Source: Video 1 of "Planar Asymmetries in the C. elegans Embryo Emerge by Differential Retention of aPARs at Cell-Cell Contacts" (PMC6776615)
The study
The authors film early C. elegans embryos live by spinning disk confocal microscopy, at the stage when left-right asymmetry arises, and study the cortical actomyosin network and the anterior/apical polarity proteins (PAR-3, PAR-6, PKC-3) in normal embryos and after RNAi or mutation of their regulators.

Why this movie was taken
It is the wild-type (WT) reference, seen from the left side of the embryo, around the transition from 6 to 8 cells. Green is NMY-2::GFP (non-muscle myosin II heavy chain); magenta is mCherry::PAR-6 (polarity protein). Single panel; individual cells are not labelled. Images are projections of the cortical sections facing the viewer; the methods give planes 0.5 µm apart, every 10 s for this type of recording. The printed clock (h:min:s) runs from 00:00:00 to 00:09:10, with zero at completion of division of the cell ABp. Scale bar 5 µm.

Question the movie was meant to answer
Where are myosin and PAR-6 at the cell surfaces and cell-cell contacts, and does their distribution change over time, and if so how?

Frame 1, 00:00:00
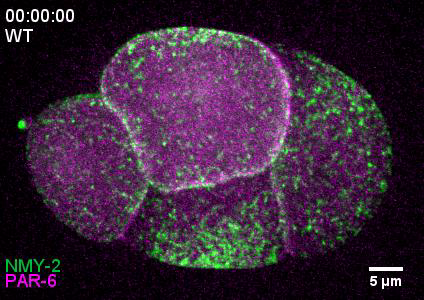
This is a wild-type C. elegans embryo of six cells. From its left-side view and cell arrangement, I read the dorsal cell as ABpl, the anterior one as ABal, the ventral one as EMS and the posterior one as P2; ABar and ABpr would be largely hidden on the right side. NMY-2 pulls on cortical actin to generate tension and flow. PAR-6 works with PAR-3, PKC-3 and CDC-42 to mark cortical domains. In other work on early embryos, these proteins favour contact-free surfaces, while contacts recruit the RhoGAP PAC-1, which restrains CDC-42. The movie asks whether cortical flow and contacts redistribute both proteins as left-right asymmetry arises.

ABp has just finished dividing, and the cortices already differ. EMS carries a dense ventral myosin meshwork and P2 has scattered foci, whereas ABpl has sparse foci over its face and a denser patch along its dorsal margin. PAR-6 outlines ABpl, including its borders with ABal, EMS and P2, with myosin beside it in places; the EMS borders with ABal and P2 are fainter. ABpl's broad PAR-6 haze could be cortical or cytoplasmic, and its bright rim partly reflects membrane seen edge-on, so this frame alone cannot establish enrichment at contacts or any flow.

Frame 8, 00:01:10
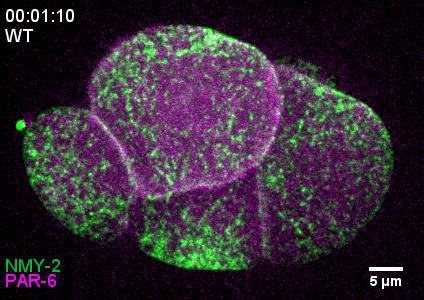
ABpl and ABal are rebuilding their cortical actomyosin after division. NMY-2 foci multiply over both cells, slowly at first and then clearly from about 40 s. In ABpl they become densest across the dorsal and anterior surface, while the centre of the exposed face stays sparser. Probably the cortex is regaining RhoA-driven contractility as these cells enter interphase. Local recruitment explains the early rise, because ABpl's foci do not move toward the centre before about 00:40. From about 00:50 they also converge at roughly 2 µm/min, so contractile flow is starting.

EMS keeps its ventral myosin meshwork and its myosin-poor zone beneath ABpl, where thin oblique NMY-2 streaks appear near the end, perhaps cortical bundles under tension. ABpl bulges anteriorly over ABal, and the EMS–P2 contact also shifts anteriorly, narrowing the visible EMS surface. Which cell drives this movement is unclear.

PAR-6 still outlines ABpl and remains prominent at its ABal and EMS contacts, with NMY-2 alongside. It dims at the P2 contact for now, perhaps because that edge tilts. The EMS–P2 contact stays fainter, so rising cortical myosin has not yet visibly cleared PAR-6 from contacts.

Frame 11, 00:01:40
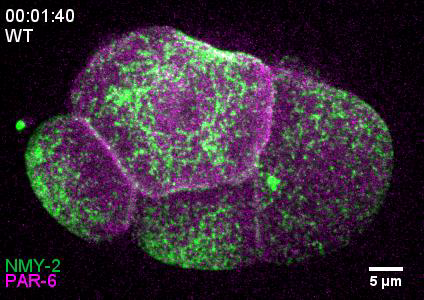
ABpl is now gathering its cortical myosin into a connected contractile network. Its NMY-2 foci grow and link into clusters and short strands, most clearly between 01:30 and 01:40, forming an open ring around a still sparse centre. The anterior margin, dense with foci at 01:10, thins as a large cluster appears further inward. The network moves toward the centre at about 3 µm/min, fastest from its dorsal and posterior sides, so flow brings myosin inward while local assembly probably enlarges the clusters.

ABpl also changes shape. Its dorsal margin flattens and then dents where NMY-2 is densest, while its myosin-poor anterior edge extends further over ABal. This fits local contraction squeezing the cell toward a weaker cortex, though pressure from hidden neighbours could contribute.

ABal loses foci beside ABpl and keeps them on its outer anterior surface. In P2, a compact NMY-2 focus builds near the junction with EMS and ABpl, perhaps a contractile pulse. PAR-6 stays along ABpl's borders, so this reorganisation has not visibly removed it from contacts.

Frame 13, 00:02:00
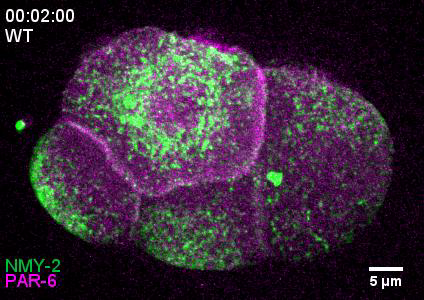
ABpl's cortical myosin is now drawing inward from its contacts. The NMY-2 network condenses into a tighter ring around the sparse centre, its posterior side withdrawing from P2 by several micrometres while that contact moves only about 1 µm. The anterior cluster shifts slightly inward even as ABpl's front advances over ABal and bends their contact. The network keeps converging at about 2–3 µm/min, as contractile cortical flow would, although disassembly at the edges would add to the clearing.

NMY-2 and PAR-6 are separating in ABpl. PAR-6 stays behind along the P2 border, which brightens as nearby myosin thins. So PAR-6 is not simply carried with the myosin, though edge tilt could contribute. A PAR-6-rich, myosin-poor strip appears dorsally by 02:00; it may belong to ABpl or to hidden ABpr.

ABal's myosin is more confined to its outer edge. P2's focus persists and stays compact, so my contractile-pulse reading weakens; a midbody remnant is possible.

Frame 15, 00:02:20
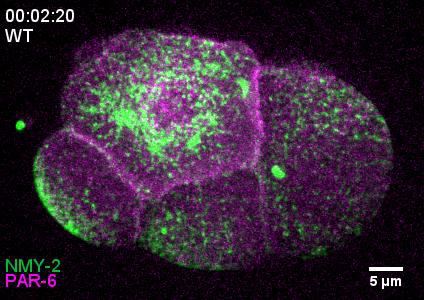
ABpl's contractile network keeps tightening, and PAR-6 now becomes clearer at its centre. The ventral side of the NMY-2 ring pulls further from the EMS border while that contact barely moves, and its foci merge into larger antero-ventral clusters. This supports inward flow with local assembly. Patchy PAR-6 brightens inside the ring and overlaps myosin at its inner edge, so ABpl probably has a medial cortical pool besides its contact pool. Flow could be concentrating it there, or it could be recruited locally.

ABpl's contacts also begin to differ. PAR-6 keeps rising at the P2 contact but has slipped by about a fifth at the EMS contact since 01:10, so the contact pool is becoming asymmetric.

The network does not converge uniformly: a compact NMY-2 patch appears near P2 by 02:10 and then hardly moves, perhaps a local contraction or a midbody remnant. The ABpl–P2 contact straightens. The dorsal PAR-6-rich strip rounds up into a bleb-like bulge by 02:10, then flattens, suggesting a brief pressure-driven protrusion of weak cortex.

EMS keeps losing its myosin meshwork, a decline that began after about 01:40, possibly as it nears division.

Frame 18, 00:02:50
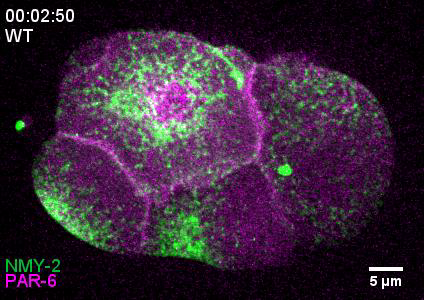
ABpl is focusing PAR-6 into a distinct medial domain, which brightens step by step to 02:50 as the NMY-2 ring draws closer. The ring's antero-ventral clusters shift dorsally and inward, widening the myosin-poor zone facing ABal and EMS. Inward flow, still about 2.5 µm/min, could carry PAR-6 medially, although local recruitment remains possible.

ABpl's contacts keep PAR-6 unequally. The P2 contact is at its brightest so far and the ABal contact holds, whereas the EMS contact fades to roughly two thirds of its early strength, before any furrow bends it. So contact PAR-6 is probably retained selectively, not emptied into the centre everywhere.

The compact NMY-2 patch near P2 now joins a line along ABpl's dorsal-posterior edge. That line probably marks the ABpl–ABpr boundary, so the bulge I called a bleb may instead be part of ABpr.

EMS rebuilds myosin in its antero-ventral cortex from 02:30, leaving its posterior cortex nearly bare. Its ventral surface flattens beside the patch, while its ventral contact with P2 shifts several micrometres posteriorly. This suggests contraction and elongation before cytokinesis, but no furrow is clear yet.

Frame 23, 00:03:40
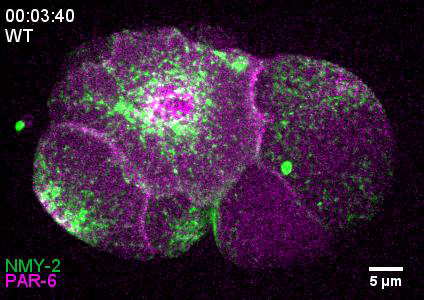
EMS is dividing. Its myosin patch gathers posteriorly and the ventral cortex beside it notches inward from about 03:10. By 03:30–03:40 a thin NMY-2 line marks the deep cleft between an anterior daughter (MS) and a posterior one (E). This is furrow constriction, probably fed by flow toward the equator as well as local recruitment. MS keeps a myosin meshwork while E's visible cortex stays nearly bare, so myosin is unequally distributed. Closure of the furrow deeper inside is not visible.

ABpl meanwhile compacts its medial PAR-6 domain, which brightens inside a patchy NMY-2 ring. Overlap is strongest at their interface, as expected if myosin flow gathers PAR-6, though local recruitment remains possible.

PAR-6 at ABpl's contacts is now clearly unequal. The P2 contact peaks near 03:10 and the ABal contact keeps its PAR-6, while the border with dividing EMS falls to about a third of its early strength. Bending around the furrow could exaggerate the last part of that loss.

ABal breaks its outer myosin sheet into clusters, with PAR-6 brightening beside them at the contact-free edge by 03:30. This may be the start of a similar outward-facing domain, although edge-on membrane could contribute.

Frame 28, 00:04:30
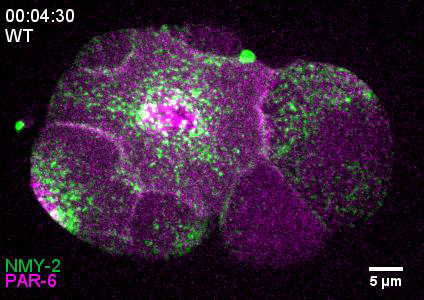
ABpl now holds its medial PAR-6 domain while the NMY-2 network around it loosens. By 04:00–04:10 the two overlap in a compact patch. The large antero-ventral myosin clusters then break into separate puncta, leaving a looser halo by 04:30, yet PAR-6 stays bright. So maintaining the domain may need less concentrated myosin than building it, perhaps through local PAR-complex binding. The remaining puncta still converge at about 2 µm/min, however, so continued flow could also be holding it together. PAR-6 stays strong at the P2 contact and present at the ABal contact, while ABpl's borders with MS and E remain weak, so the contact asymmetry persists after EMS divides.

ABal strengthens its own PAR-6 cap at the contact-free edge, flanked by myosin foci, supporting an outward-facing domain there too.

The patch on ABpl's dorsal-posterior edge condenses into a bright sphere as its attached line shortens, so it is probably ABp's midbody remnant, not a contractile patch. P2's compact focus fades abruptly by 04:00, through internalisation or leaving the imaged planes. P2 gathers myosin dorsally and anteriorly and rounds up, possibly preparing to divide. The NMY-2 line at the MS–E cleft fades as constriction ends.

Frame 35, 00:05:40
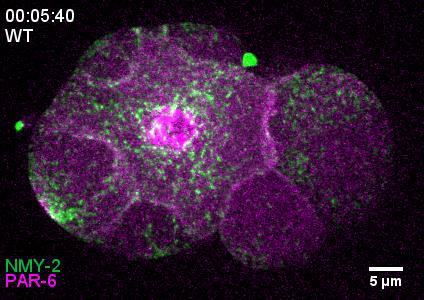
ABpl consolidates its medial PAR-6 domain as its surrounding myosin declines. The irregular patch rounds up by 05:00–05:20 and stays bright, while NMY-2 falls back to a thin rim and scattered puncta, most clearly by 05:40. This strengthens the idea that PAR-6 does not need dense myosin to stay concentrated, but the remaining foci still move inward at about 1–2 µm/min, so weak flow may still contribute. NMY-2 also drops in P2 and MS, so a shared cell-cycle decline is possible, as is some bleaching or focus loss. The ABal and P2 contacts keep PAR-6, while the borders with MS and E stay faint.

ABal's PAR-6 cap thins to a narrow edge signal beside a persistent myosin cluster, perhaps because the domain weakens or rotates out of view.

ABpl extends ventrally between MS and E, widening their separation at the surface, while MS shifts anteriorly and E rounds up. In other work ABpl pushes a lamellipodium into the EMS cleavage groove before moving ventrally (PMC8484649), so spreading into the gap is the likelier reading, though the daughters may also be pulling away. P2 has not divided.

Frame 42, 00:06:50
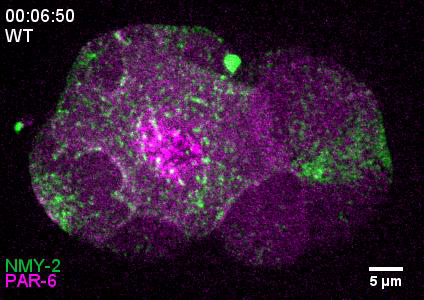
ABpl's medial PAR-6 domain starts to loosen as inward movement of its myosin stops. The patch keeps its size, about 55 µm², and its brightness to about 06:20, while sparse NMY-2 foci still move inward at roughly 1.5–2 µm/min. By 06:40 that convergence has ended, and the patch is broader, coarser, dimmer and elongated obliquely toward the postero-ventral side. NMY-2 no longer forms a rim but remains as scattered puncta and short strands, some within the domain. This qualifies my 05:40 reading: PAR-6 outlasts dense myosin, but keeping it compact may still need the remaining contractility. Stretching as ABpl spreads could also contribute.

P2 is reorganising its cortex, probably to divide. From 06:20 NMY-2 rises and shifts ventrally, forming a dense band by 06:40–06:50 with a sharp ventral limit, while the dorsal cortex thins and the posterior side flattens. This resembles EMS before its furrow, but no ingression is clear. PAR-6 at the ABpl–P2 border falls from about 05:50 and is faint by 06:50, through real loss or contact tilt as P2 changes shape.

ABal's myosin spreads from the outer edge over its exposed face. MS keeps little visible myosin.

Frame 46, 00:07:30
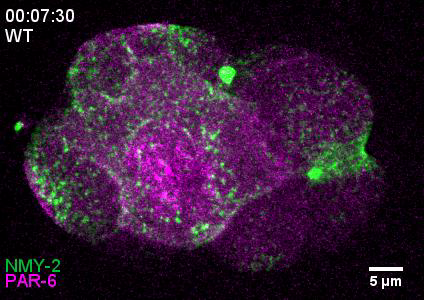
P2 is now in cytokinesis, confirming the suspicion at 06:50. Its NMY-2 band narrows and intensifies, and the posterior surface indents to a sharp notch by 07:20–07:30. A dense focus marks the band's opposite end, beside E and ABpl, but stays almost still, so the visible ingression comes from the posterior side. The furrow separates a larger dorsal daughter (C) from a smaller ventral one (P3). Complete separation is not visible.

ABpl's medial PAR-6 domain keeps dispersing: its clusters fade and spread from 07:00, leaving a broad, dim, coarse patch by 07:30. NMY-2 puncta lie mostly around it, especially posteriorly, without drawing it together. The domain is probably disassembling as the cell cycle advances, though stretching could contribute.

The patch also shifts several micrometres ventrally while ABpl covers MS and a rounded neighbour, probably ABar, emerges dorsally. ABp's midbody remnant moves ventrally too, by nearly 2 µm, whereas the inner end of P2's band does not. The AB cells are therefore probably sliding or twisting against the posterior cells, which a roll of the whole embryo would not produce. PAR-6 reappears along the outer edges of ABal and the dorsal cells, which supports outward-facing domains there.

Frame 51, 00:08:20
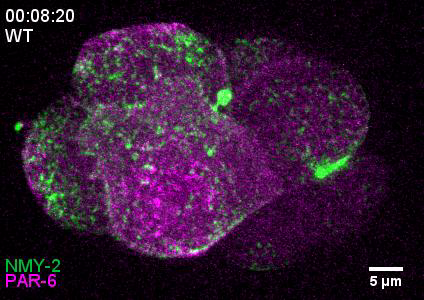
P2 is completing its furrow: the NMY-2 band collapses into a short line between C and P3, while the posterior notch advances inward by a few micrometres and smooths out. The end beside E hardly moves, so most of the visible late closure again comes from the posterior side. Abscission cannot be judged.

ABpl no longer holds a compact medial PAR-6 domain. Its remaining clusters dim and scatter over the ventral half, among loose NMY-2 puncta that never rebuild a ring. This supports disassembly, though the domain is also turning toward the edge. The thin line of both proteins at ABpl's ventral margin by 08:10–08:20 is probably cortex now seen edge-on.

The AB cells keep moving against the posterior cells: the patch, dorsal cells and midbody remnant all shift ventrally by several micrometres, but P2's furrow and E do not follow. ABpl's dorsal tongue, which reached the dorsal outline between the dorsal surfaces at 07:30, also begins to withdraw ventrally from there. The dorsal cells, turning into view, show NMY-2 clusters and more surface PAR-6, consistent with outward-facing domains there.

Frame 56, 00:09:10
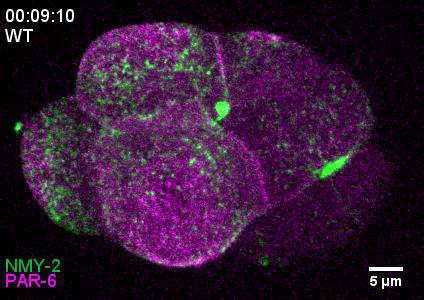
ABpl has lost its compact medial PAR-6 domain. The last coarse clusters fade by about 08:50–09:00, leaving fine-grained PAR-6 across the ventral half of its exposed face. NMY-2 also becomes finer, with a loose scatter of puncta toward the dorsal-posterior side and no rebuilt ring. Both cortical networks are therefore dispersing, probably with the cell cycle. ABpl's ventral margin becomes rounder as its posterior corner draws back from the C–E side, perhaps early mitotic rounding, though continued turning could add to this. Its dorsal tongue has also withdrawn, fully exposing the rounded dorsal neighbour.

PAR-6 reappears as a sharp line at the ABpl–C border, mainly after 08:50. It may be returning after the medial domain has gone, or it may have been there all along and show again because the contact is now more upright.

The presumed ABar breaks its posterior myosin cluster into smaller foci while PAR-6 stays over its outward surface and marks its contact with a dorsal neighbour, probably ABpr. ABp's midbody remnant shifts about 2 µm ventrally, so the AB cells keep turning. The C–P3 myosin line shortens only slightly, consistent with late closure.

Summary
In ABpl, cortical NMY-2 flows inward while PAR-6 gathers medially and its contacts become unequal. After ABp divides, ABpl has sparse myosin and PAR-6 along its contacts. Myosin foci multiply by 01:10, link into a network by 01:40, and withdraw from the P2 and EMS borders as a tightening ring (02:00–02:50). The network converges at about 2–3 µm/min from about 00:50 to 04:00 and more slowly until about 06:20. PAR-6 accumulates inside the ring, most compactly around 03:40–06:20. Inward flow probably helps gather it, though local recruitment could contribute. Meanwhile PAR-6 rises at the P2 contact, holds at ABal and fades at EMS. When convergence stops, by about 06:40, the medial domain loosens; it fragments from 07:00 and is gone by 09:00. ABal and the dorsal cells also show outward-facing PAR-6, while their domains are seen less completely.

EMS meanwhile cleaves into MS and E (furrow from about 03:10), and P2 into C and P3 (band from about 06:40, notch by 07:20–07:30), each using an equatorial myosin band. From about 06:50 the AB cells clearly shift ventrally relative to the posterior cells.

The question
Both proteins change distribution. In ABpl, NMY-2 goes from sparse, with a dorsal concentration (00:00), to a ring withdrawn from contacts (02:00), to clusters around the PAR-6 domain (03:40), to dispersed puncta (06:50, 09:10). PAR-6 starts along all of ABpl's contacts, adds a medial domain on the contact-free surface (03:40), then loses its compactness (06:50) and spreads (09:10). The contacts diverge: P2 brightens to about 03:10 and stays strong until about 05:40, ABal changes little, and EMS drops to about a third of its early strength by 03:40. The study's other wild-type left-side embryos, labelled for PAR-6 or PKC-3, show the same order. So ABpl's PAR-6 is both medial and selectively retained at contacts.

The movie answers clearly where and when this happens in ABpl, but only partly for other cells and for late contacts, because turning and contact tilt alter their signal. It does not show whether myosin causes PAR-6 movement.

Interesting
First, ABpl's PAR-6 domain outlasts its dense myosin ring (about 04:30–06:20) but loosens when the remaining inward flow stops. Keeping it may need only weak contractility, helped perhaps by PAR-complex binding. Myosin convergence alone seems insufficient: in this study's pac-1 mutant embryo ABpl also forms a myosin ring, yet PAR-6 stays brightest at the contacts and no comparable medial patch forms. I am fairly sure of the order, unsure of the cause. Inactivating temperature-sensitive NMY-2 before or after 03:40, with FRAP of PAR-6, would test this.

Second, E's visible cortex is nearly bare of myosin while MS keeps a meshwork (03:40). Other work finds the same difference and, by laser ablation, roughly twice the cortical tension in E, so less myosin here does not mean a slacker cell; losing the Wnt MOM-2 nearly equalises cortical F-actin between the daughters (PMC8484649). The difference is clear here only on the visible side. What holds E tense with so little myosin is open; measuring myosin phosphorylation and actin crosslinking in E and MS would test it.

Third, ABp's midbody remnant, ABpl's PAR-6 patch and the dorsal cells shift ventrally by several micrometres while E and P2's furrow do not (06:50–08:20). AB cells may slide or twist against posterior cells; in other work ABpl travels far across the embryo at this stage as part of the left-right arrangement (PMC8484649). I am moderately sure; whole-volume membrane tracking, with adhesion or myosin perturbed, would separate sliding from tilt.

